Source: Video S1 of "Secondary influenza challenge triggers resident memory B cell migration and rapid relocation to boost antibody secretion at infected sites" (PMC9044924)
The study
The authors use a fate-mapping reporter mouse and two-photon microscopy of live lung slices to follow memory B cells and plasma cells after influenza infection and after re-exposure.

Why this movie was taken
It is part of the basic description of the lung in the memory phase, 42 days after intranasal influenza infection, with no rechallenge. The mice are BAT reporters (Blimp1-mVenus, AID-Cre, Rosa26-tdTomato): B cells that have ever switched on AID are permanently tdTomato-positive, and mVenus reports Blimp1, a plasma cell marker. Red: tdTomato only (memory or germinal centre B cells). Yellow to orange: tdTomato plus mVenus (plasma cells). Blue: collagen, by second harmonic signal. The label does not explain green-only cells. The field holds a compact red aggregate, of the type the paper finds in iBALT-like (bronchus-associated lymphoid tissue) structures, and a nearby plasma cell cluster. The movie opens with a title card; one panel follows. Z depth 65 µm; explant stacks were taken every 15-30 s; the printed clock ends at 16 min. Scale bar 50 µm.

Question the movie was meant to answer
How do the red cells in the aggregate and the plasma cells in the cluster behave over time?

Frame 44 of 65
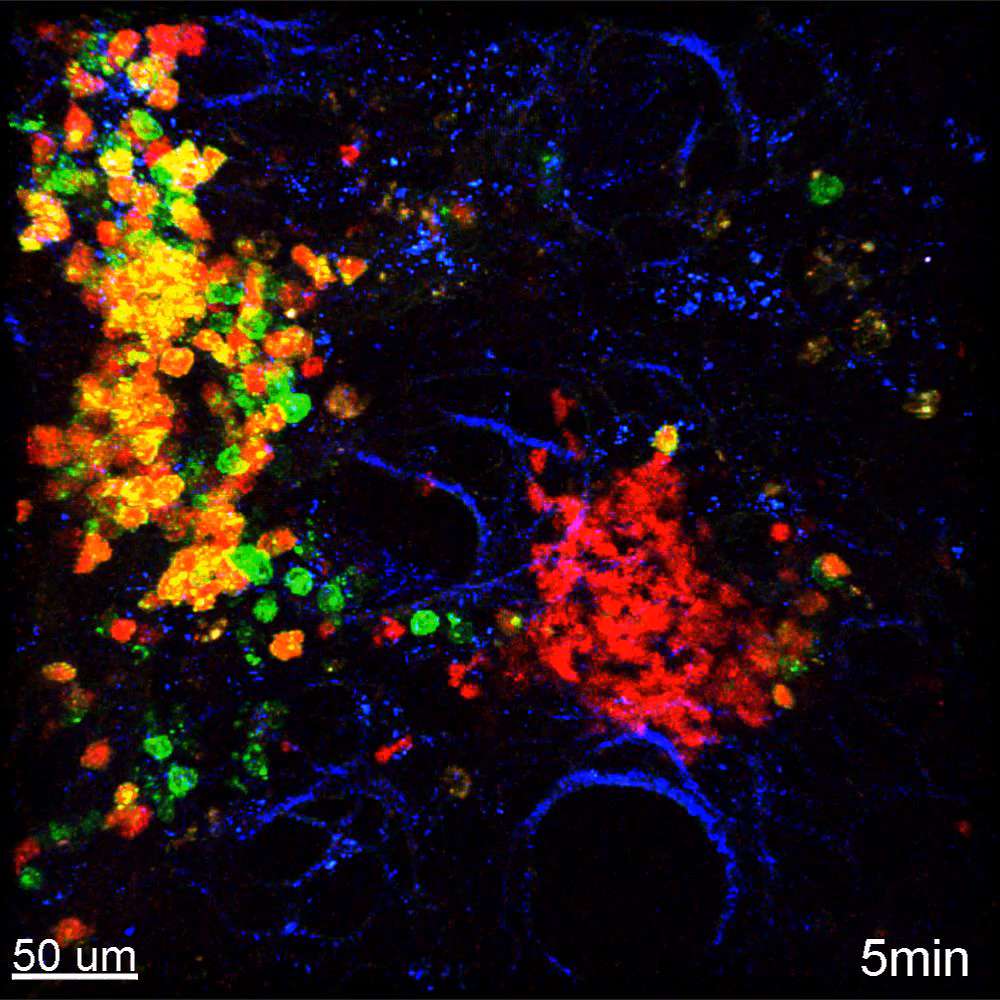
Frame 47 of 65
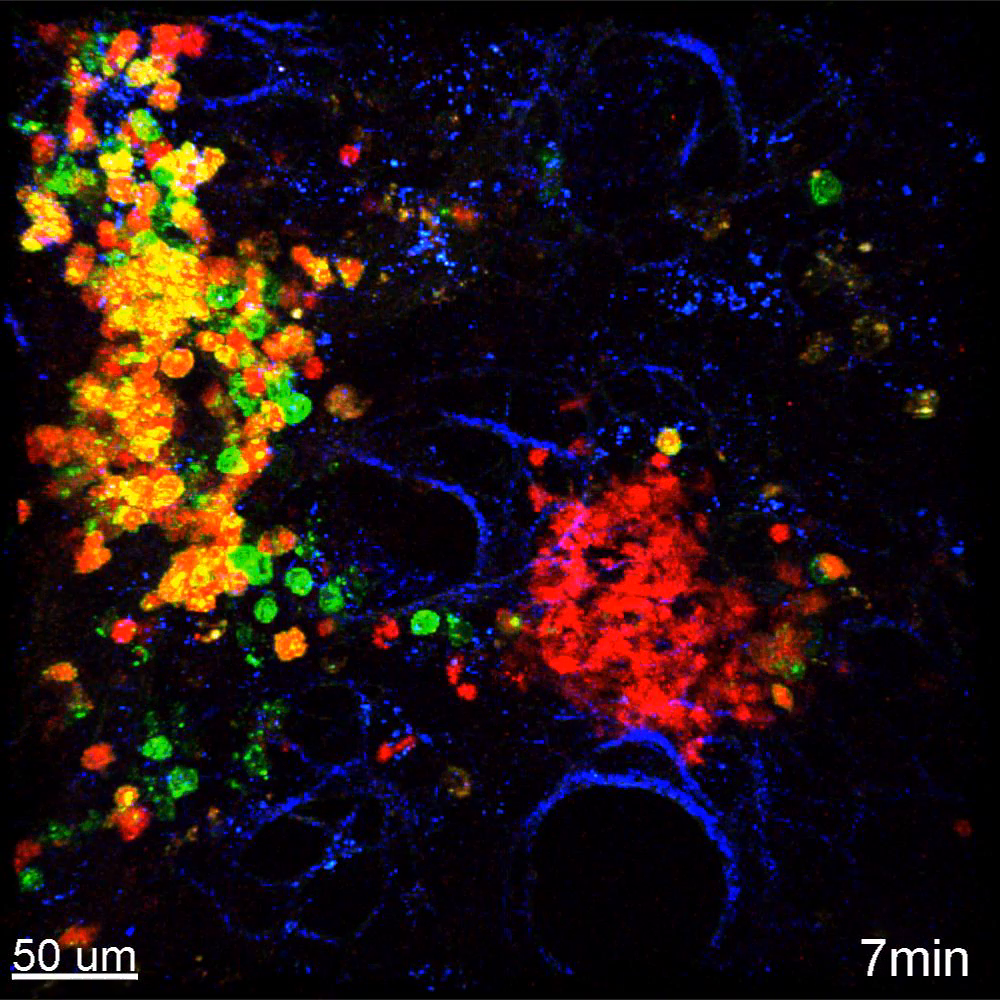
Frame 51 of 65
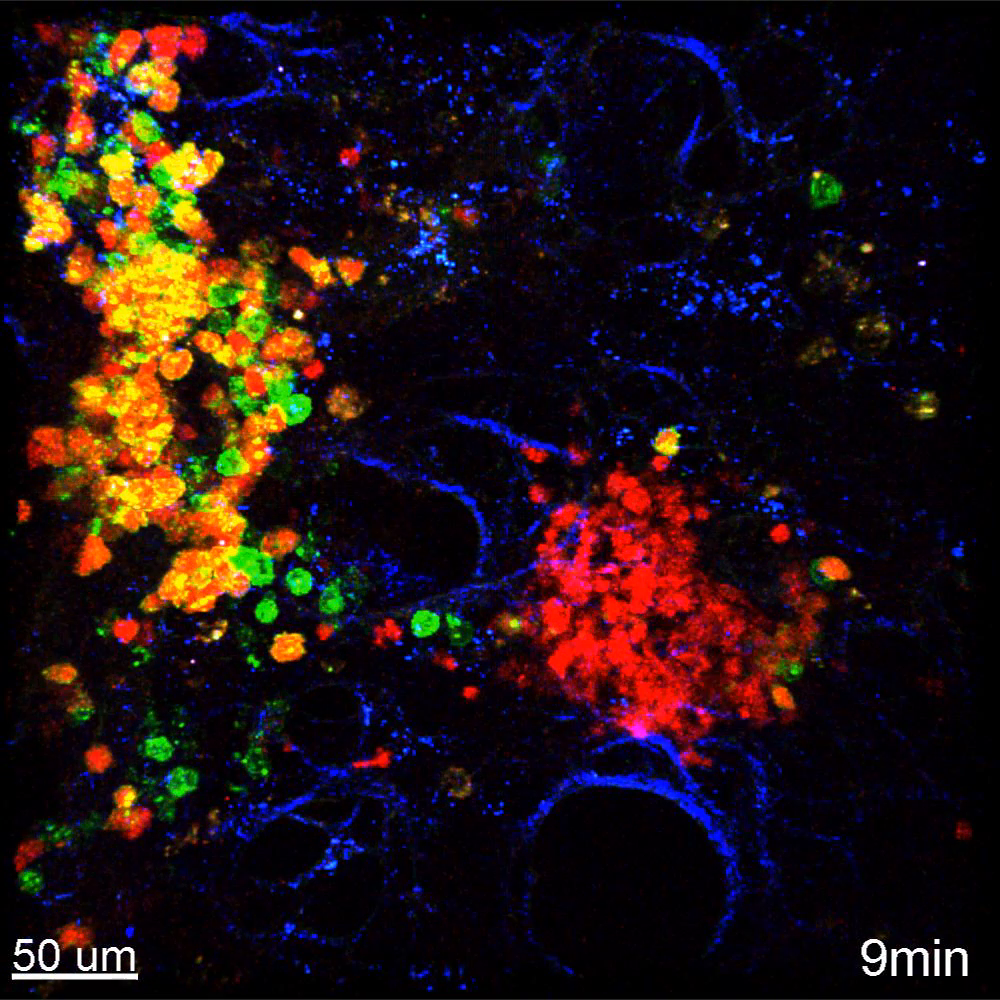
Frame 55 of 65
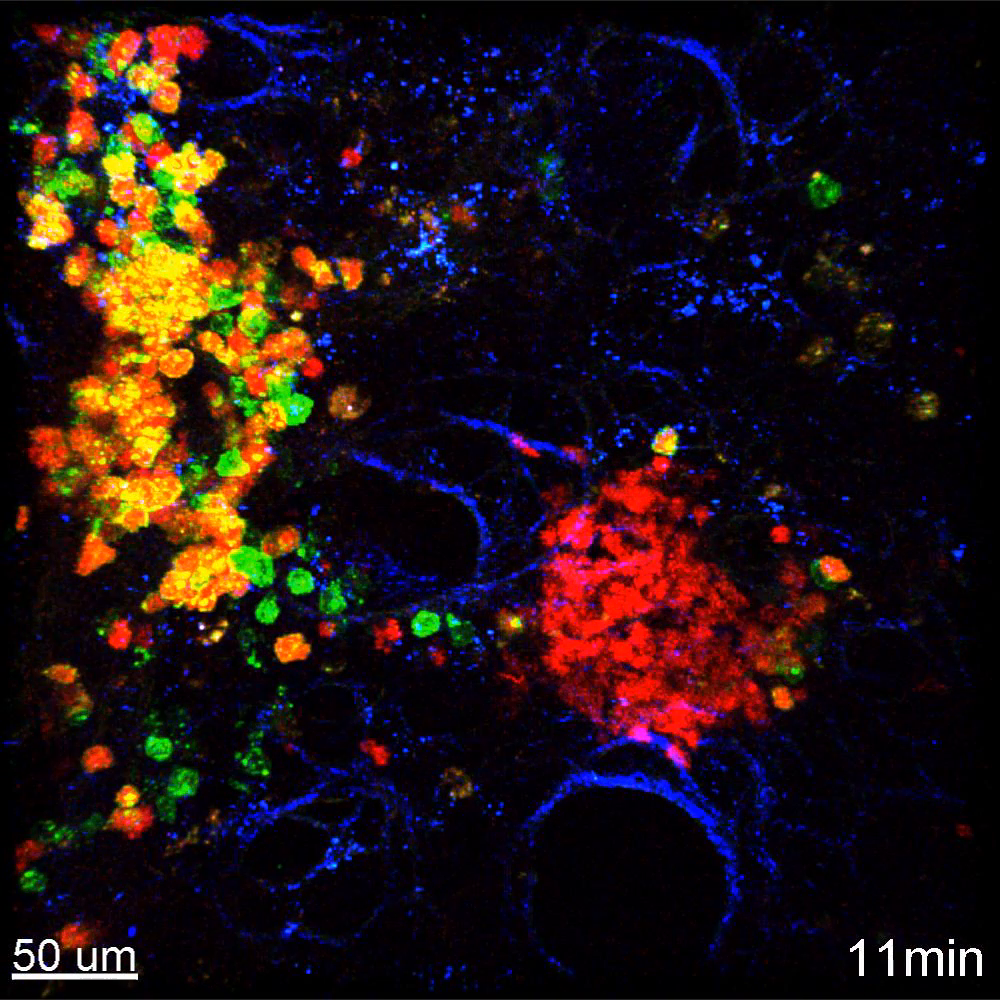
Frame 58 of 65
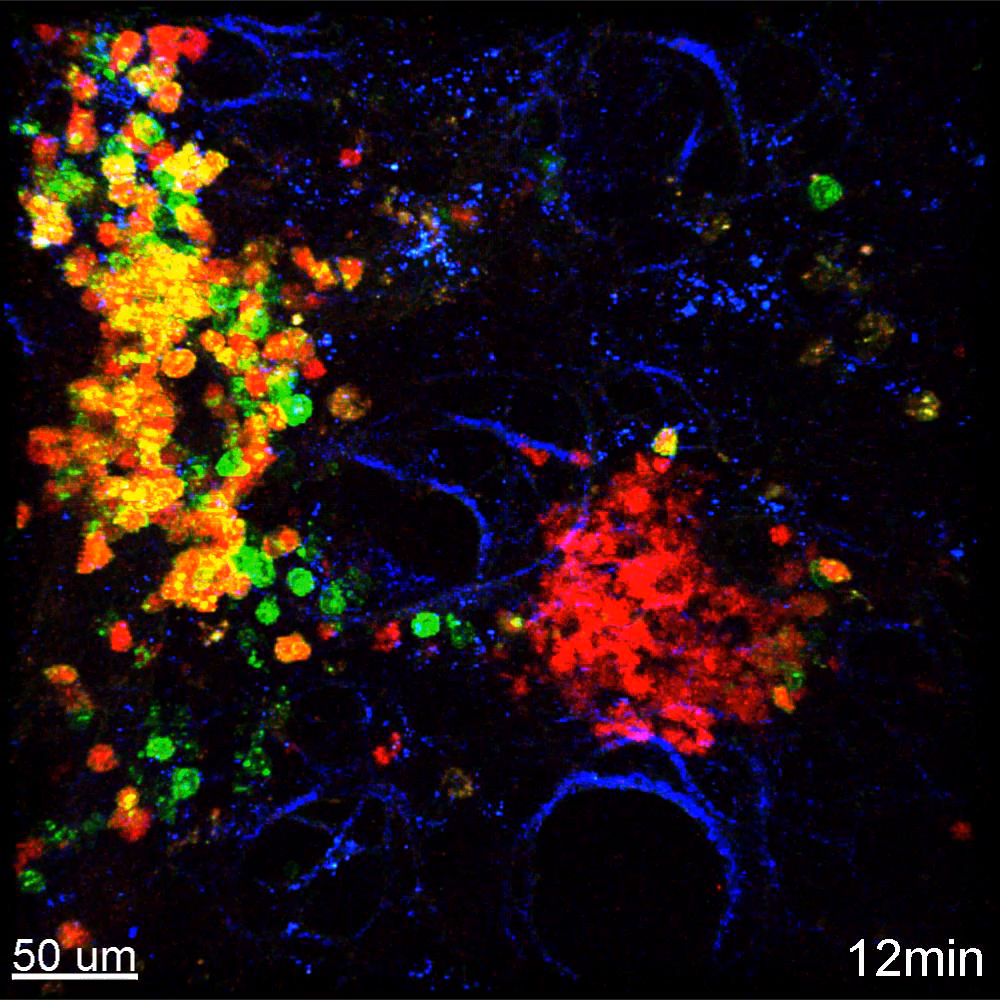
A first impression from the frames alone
A tdTomato-only cell leaves the aggregate, lingers on collagen, reverses and merges back within about ten minutes. The frames show a cell-sized tdTomato-only body separate from the edge by 5 min, stay beside the thick strand, creep outward until about 11 min, reverse, and become continuous with the aggregate by 15 min. Inference: the border of a memory-phase lung aggregate may be a patrolled zone that cells cross both ways, rather than a strict retention edge or a one-way exit. A slow outward phase against a quicker return (about 7 µm/min over one step) would fit a retention cue gained or regained outside the aggregate, but this is one cell and its identity after merging is lost.

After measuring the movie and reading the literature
A B cell steps out and comes back
In a living slice of mouse lung six weeks after influenza, one B cell left a dense cluster, sat for several minutes beside a nearby collagen strand and returned to the cluster within about ten minutes, a kind of excursion already filmed at lymph node germinal centres.

The event is real, but it is one cell. After correcting a 2.4 µm drift, the 33 distinct time points (about 30 s apart) show a smooth aggregate edge at frame 40, a protrusion at 41 and a separate red body by 43-44. It stays about 8 µm wide and tdTomato-only. It lies within 2 µm of collagen in frames 48-57, turns at 57-58, is back in contact at 61 and incorporated by 62-64. It was outside for about nine minutes and reached about two cell diameters beyond the average edge. No frame jump or bleaching explains this. Depth is not known: contact with collagen or aggregate is contact in a projection. Of three other bodies followed at the border, none repeats the excursion cleanly.

The cause is untested. The first reader's speed asymmetry is not established. The leading edge moved at 8.7 µm/min in the fastest minute of exit, about 5.6 over two minutes, and 7.1 on return; centroid steps, clipped during exit, lean towards a faster return. Against a purely random account, a toy walk built from the cell's own steps returned within ten minutes in only 5-11% of runs that went over 8 µm out. That hints at an inward bias, but the event was picked after the fact, exits were not counted, and ordinary germinal centre confinement would supply such a bias. What the pixels support is narrow: this border is not a strict one-way barrier for this cell.

The other movies give no test, since none has a compact edge; S4 was not opened.

The source paper calls the cells highly motile but confined and does not mention exit or return in the passages retrieved. However, Figure S1F Example 1 is the same field, and a plotted track extends beyond the outline where this cell went. The authors very probably tracked it, without comment.

The behaviour is known in lymph node. In control explants, germinal centre B cells left the main aggregate, wandered and turned back into the same germinal centre, at 8-9 µm/min. Recycling by a longer route is also published. I found no lung report.

I conclude that this is most likely an ordinary excursion of a confined, motile B cell, at a new site. New are only the lung setting and the pause by collagen, in one cell. The useful next step is to count exits and returns in the original 3D stacks.

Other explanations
Percentages are not exclusive.
(1) Unbiased crawling with chance return. Toy 2D walk using this cell's own step speeds: 25-65% of all runs returned in 10 min, but of the runs that went over 8 µm out only 5-11% did. This counts mildly against chance; it is not a refutation, since the number of exits is unknown, the event was picked after the fact, and the steps come from the same cell. About 30%.
(2) Retention cue gained or regained outside. For: the low far-return rate in the toy walk, and centroid steps that are faster on return. Against: leading-edge speeds are similar; nothing separates a cue gained outside from standing confinement. About 12%.
(3) Guidance or trapping by collagen: 0-2 µm from collagen for 10 frames, with a second body also at the strand; overlap in projection only and no chance baseline. About 25% that it mattered.
(4) Different cells, or overlap in depth: one continuous body while outside; after frame 61 identity is lost and re-entry could be overlap. About 10%.
(5) Drift, splice or focus artefact: rejected. Under 3%.

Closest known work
Nearest: PMC13720956 (opened). In control lymph node explants, GC B cells 'left the main GC aggregate and wandered before turning back into the same GC' (Fig. 1c); extra-GC speeds 8-9 µm/min. Same: reporter-marked B cell, compact aggregate, explant, exit and return. Differs: lymph node, protein immunisation, no collagen pause in the passages read; it tests Gα13 confinement. Left as new: only the site (a memory-phase lung aggregate) and the pause by collagen, each in 1 cell.
PMC9072412 (opened): GC-emigrant memory B cells recycle via the subcapsular sinus back towards the GC; longer route, lymph node.
PMC12002176 (opened): lung ectopic GCs are less densely packed and export memory B cells locally; no live border tracking in the passages read.
PMC6450362 and PMC13342993 (opened by word search): no match for two-photon, live imaging or motility.

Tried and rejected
Drift, repeated frames, bleaching: drift corrected, others absent. Slow-out/quick-in: not established; leading-edge speeds are similar, centroid steps lean towards a faster return, windows and clipping matter. Whole-border census for repeats: no second clean far excursion, 0 of 3 bodies followed (a check for the right-edge body). Random-walk null: mildly against chance return after a far excursion, but a 2D toy from one cell. Other movies: no comparable edge. Searches for a lung report of B cell exit and re-entry: none found. Not run: chance baseline for collagen contact.

